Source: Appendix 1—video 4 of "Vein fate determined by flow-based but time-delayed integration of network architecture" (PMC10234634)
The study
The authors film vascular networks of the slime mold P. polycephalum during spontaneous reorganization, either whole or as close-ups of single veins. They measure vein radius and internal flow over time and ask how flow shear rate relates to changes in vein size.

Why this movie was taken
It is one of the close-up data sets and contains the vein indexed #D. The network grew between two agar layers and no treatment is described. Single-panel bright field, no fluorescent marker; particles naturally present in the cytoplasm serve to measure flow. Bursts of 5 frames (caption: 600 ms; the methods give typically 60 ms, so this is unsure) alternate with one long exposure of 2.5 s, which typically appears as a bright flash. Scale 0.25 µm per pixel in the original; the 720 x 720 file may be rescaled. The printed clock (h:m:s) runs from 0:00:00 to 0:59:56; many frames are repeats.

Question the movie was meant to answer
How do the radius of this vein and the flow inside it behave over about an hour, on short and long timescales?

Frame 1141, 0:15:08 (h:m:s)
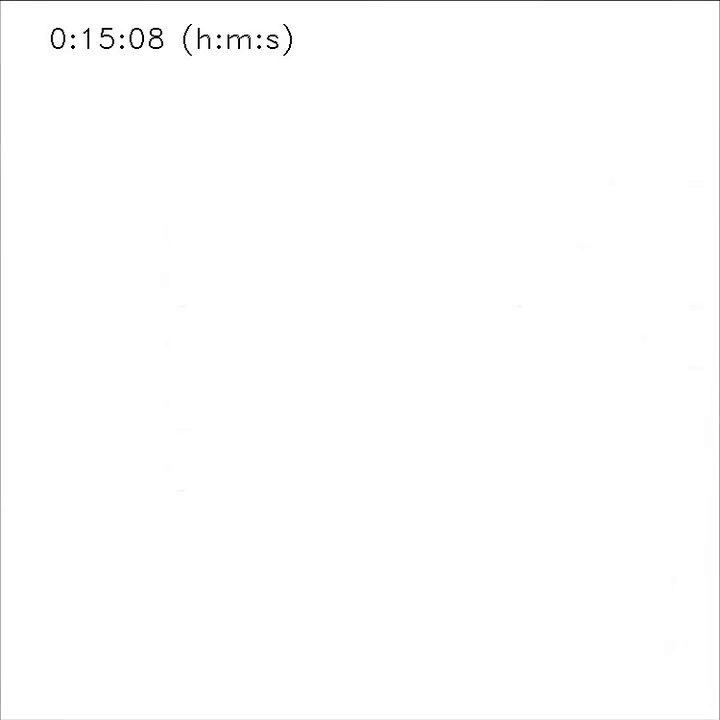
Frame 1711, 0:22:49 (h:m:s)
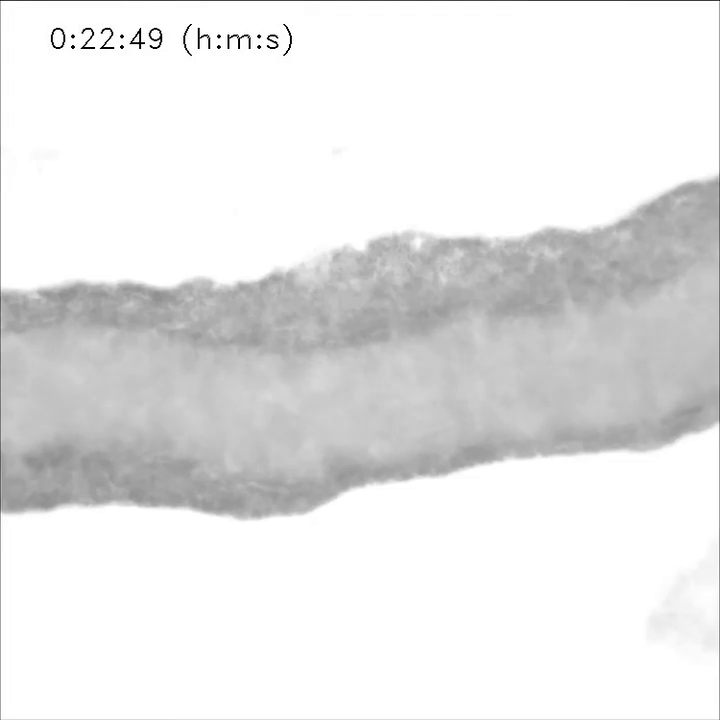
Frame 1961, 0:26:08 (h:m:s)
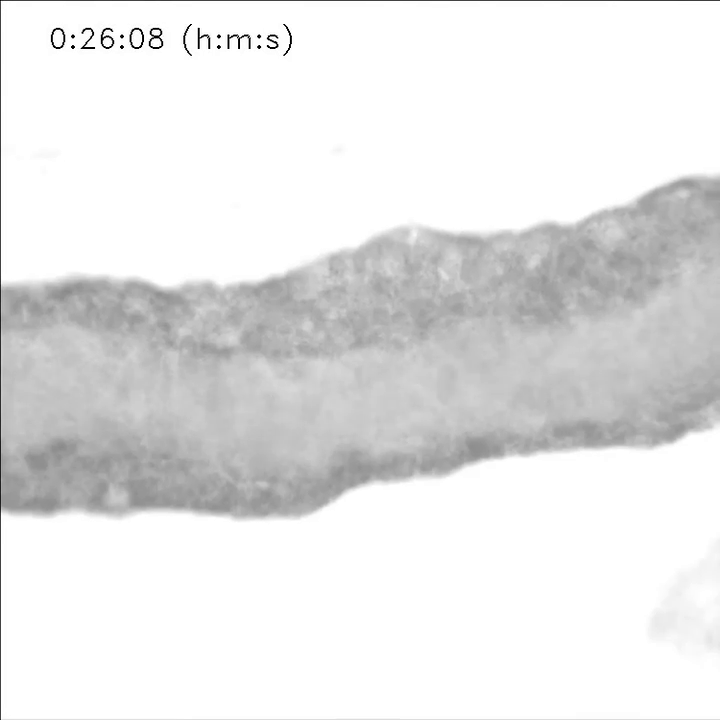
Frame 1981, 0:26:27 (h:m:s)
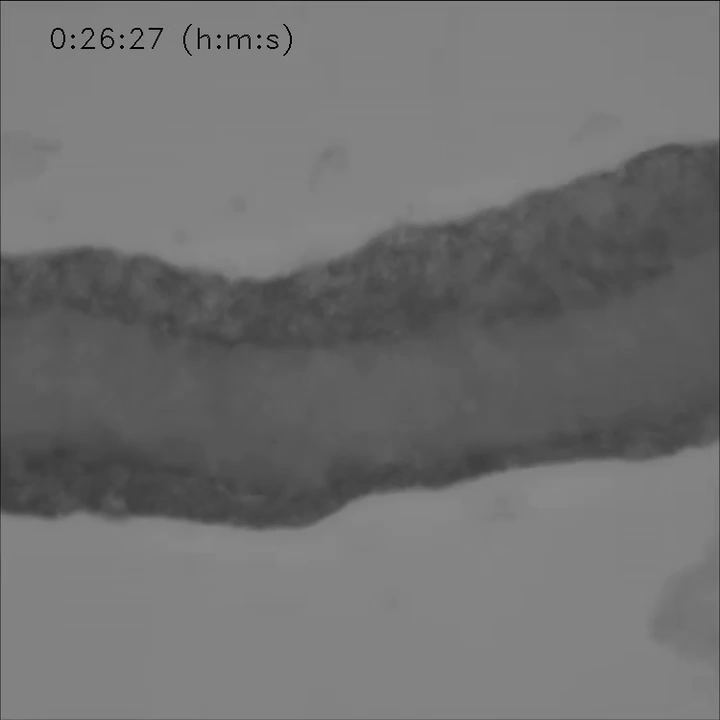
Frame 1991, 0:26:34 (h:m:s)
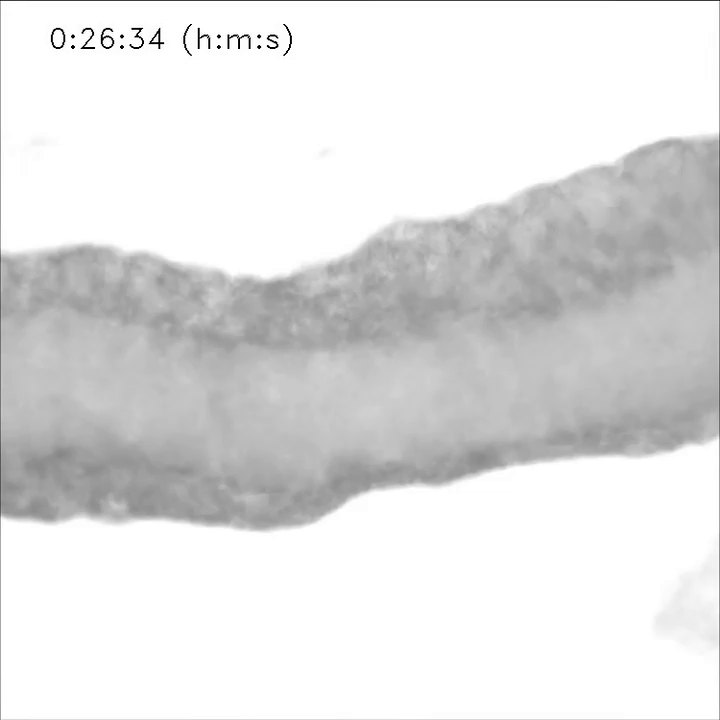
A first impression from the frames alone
Streaming and channel opening start about ten minutes before the tube widens. Seen: lane granules begin to turn over within seconds at about 11-14 min and the lane grows from about a quarter to about half of the tube by 22:49, while the cycle-averaged outer width stays nearly level. Only from about 24 min do both limits of the pumping climb, to about a third wider at the plateau. Inference: flow or shear rises first and the wall remodels after a delay much longer than one contraction cycle. Alternatively, gel-to-sol conversion of the inner wall opens the lane, and a separate network-wide pressure change widens the tube later. One vein gives an order of events, not a cause.

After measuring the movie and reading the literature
Flow starts about eleven minutes before vein widens
In the one widening event seen in one slime mold vein, the fluid core starts to stream about eleven minutes before the tube swells; the authors already plot shear and radius for this vein in that order, and whether flow causes the swelling is untested.

What could not be tested comes first. Cause was not tested: no flow step, pressure or stiffness data exist for this movie, and velocimetry was impossible with every 8th frame. The lag statistic is not significant: random-phase versions of the flow signal match width change as well in 52 of 300 runs. Across three testable veins, only 1 of 5 streaming onsets is followed by sustained widening on film, and the other clips are short.

What is seen is an order of events in one vein. A slime mold vein is a pumping tube with a gel wall and a fluid core. Until about 10 min the core's texture could be matched after 6.4 s almost as well as the wall's. Sustained turnover began at 13.1, 12.1 and 12.8 min in the left, middle and right thirds; the wall showed no such rise. Width left its plateau at 23.6-23.7 min in all three. Raw crops agree: still texture at 8 min, new granules each frame at 14.5 min. Cycle-averaged width was 234-239 px from 17 to 23 min and 324 px at 38 min, both limits rising. Sharpness and timing exclude a focus or exposure explanation. Lane growth is smaller than reported: 0.27 to 0.38 of the tube by brightness.

The authors plot this vein. Their shear rises from about 0.44 to 1.14 per s while radius is flat or falling; radius turns up about 1.5 min after the peak. With their threshold of 0.79 per s, the turn follows the crossing by about 3.5 min. My inference is that most of the eleven minutes is shear climbing to threshold, followed by a short wall delay. Evidence for this is weak. Fits with no delay are about as good as 1-2 min. Delays of 6-8 min fit worse overall but time the turn better. The digitised curves score highest at a negative lag. Lane fraction to 40 min correlates best with widening at zero lag.

Core liquefaction with a separate pressure change remains a serious rival. Pumping strength is the same before and after streaming starts (0.046 and 0.048 of width), so something else gates flow. A softening idea is published for mesoplasmodia, without timing against tube width.

Minutes follow the printed clock and may be off by about 10%. The order is already plotted in Appendix 2-figure 5D and Appendix 1-figure 2; what is left as new is small and rests on one vein.

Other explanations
1. Gel-to-sol opening of the core, then a separate pressure or stiffness change that widens the tube: about 35%. For: the core is still and then streams with unchanged pumping (0.046 against 0.048), so pumping strength does not set the onset; the bright lane is there before it streams. Against: the loss and return of flow also come before the end of narrowing. Untested: no pressure or stiffness data.
2. Wall delay itself near or above 6 min: about 12%. For: raw gap; long delays put the radius turn at the right time; the paper obtains 753 s for #E but doubts it. Against: poor overall fit.
3. Focus drift, exposure switch or repeated frames: about 3%. Against: wall and edge sharpness steady over 11-20 min, wall index flat, widening starts before the switch, no repeated non-white kept frames.
Clock error changes minutes, not order: width matches the paper's radius at a time scale of 0.85-0.95 (r 0.93-0.94); clocks in app1-videos 3, 5 and 6 are clearly compressed.

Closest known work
PMC10234634 (source, opened) is the nearest: same vein, same order, plotted. Left as new: only the separation of streaming onset from later shear rise, and the unchanged pumping across that onset, in 1 vein. PMC6478327 (opened): mesoplasmodia; cortex softening proposed to raise flow, channels as faster endoplasm pushed through more stationary cytoplasm; resembles rival 1, no timing against tube width. PMC4057197 and PMC6688797 (abstract openings only): gel-fluid models, no vein timing. PMC4333124 (abstract opening only): flow-mediated dilation of an artery, an analogy.

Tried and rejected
Focus drift, exposure switch, repeated frames. Burst velocimetry: not possible with every 8th frame. Cross-correlation as proof of delay: broad and not better than random-phase surrogates (52 of 300). Model fits as proof of a short delay: no delay fits about as well. #K as a test: index saturated.

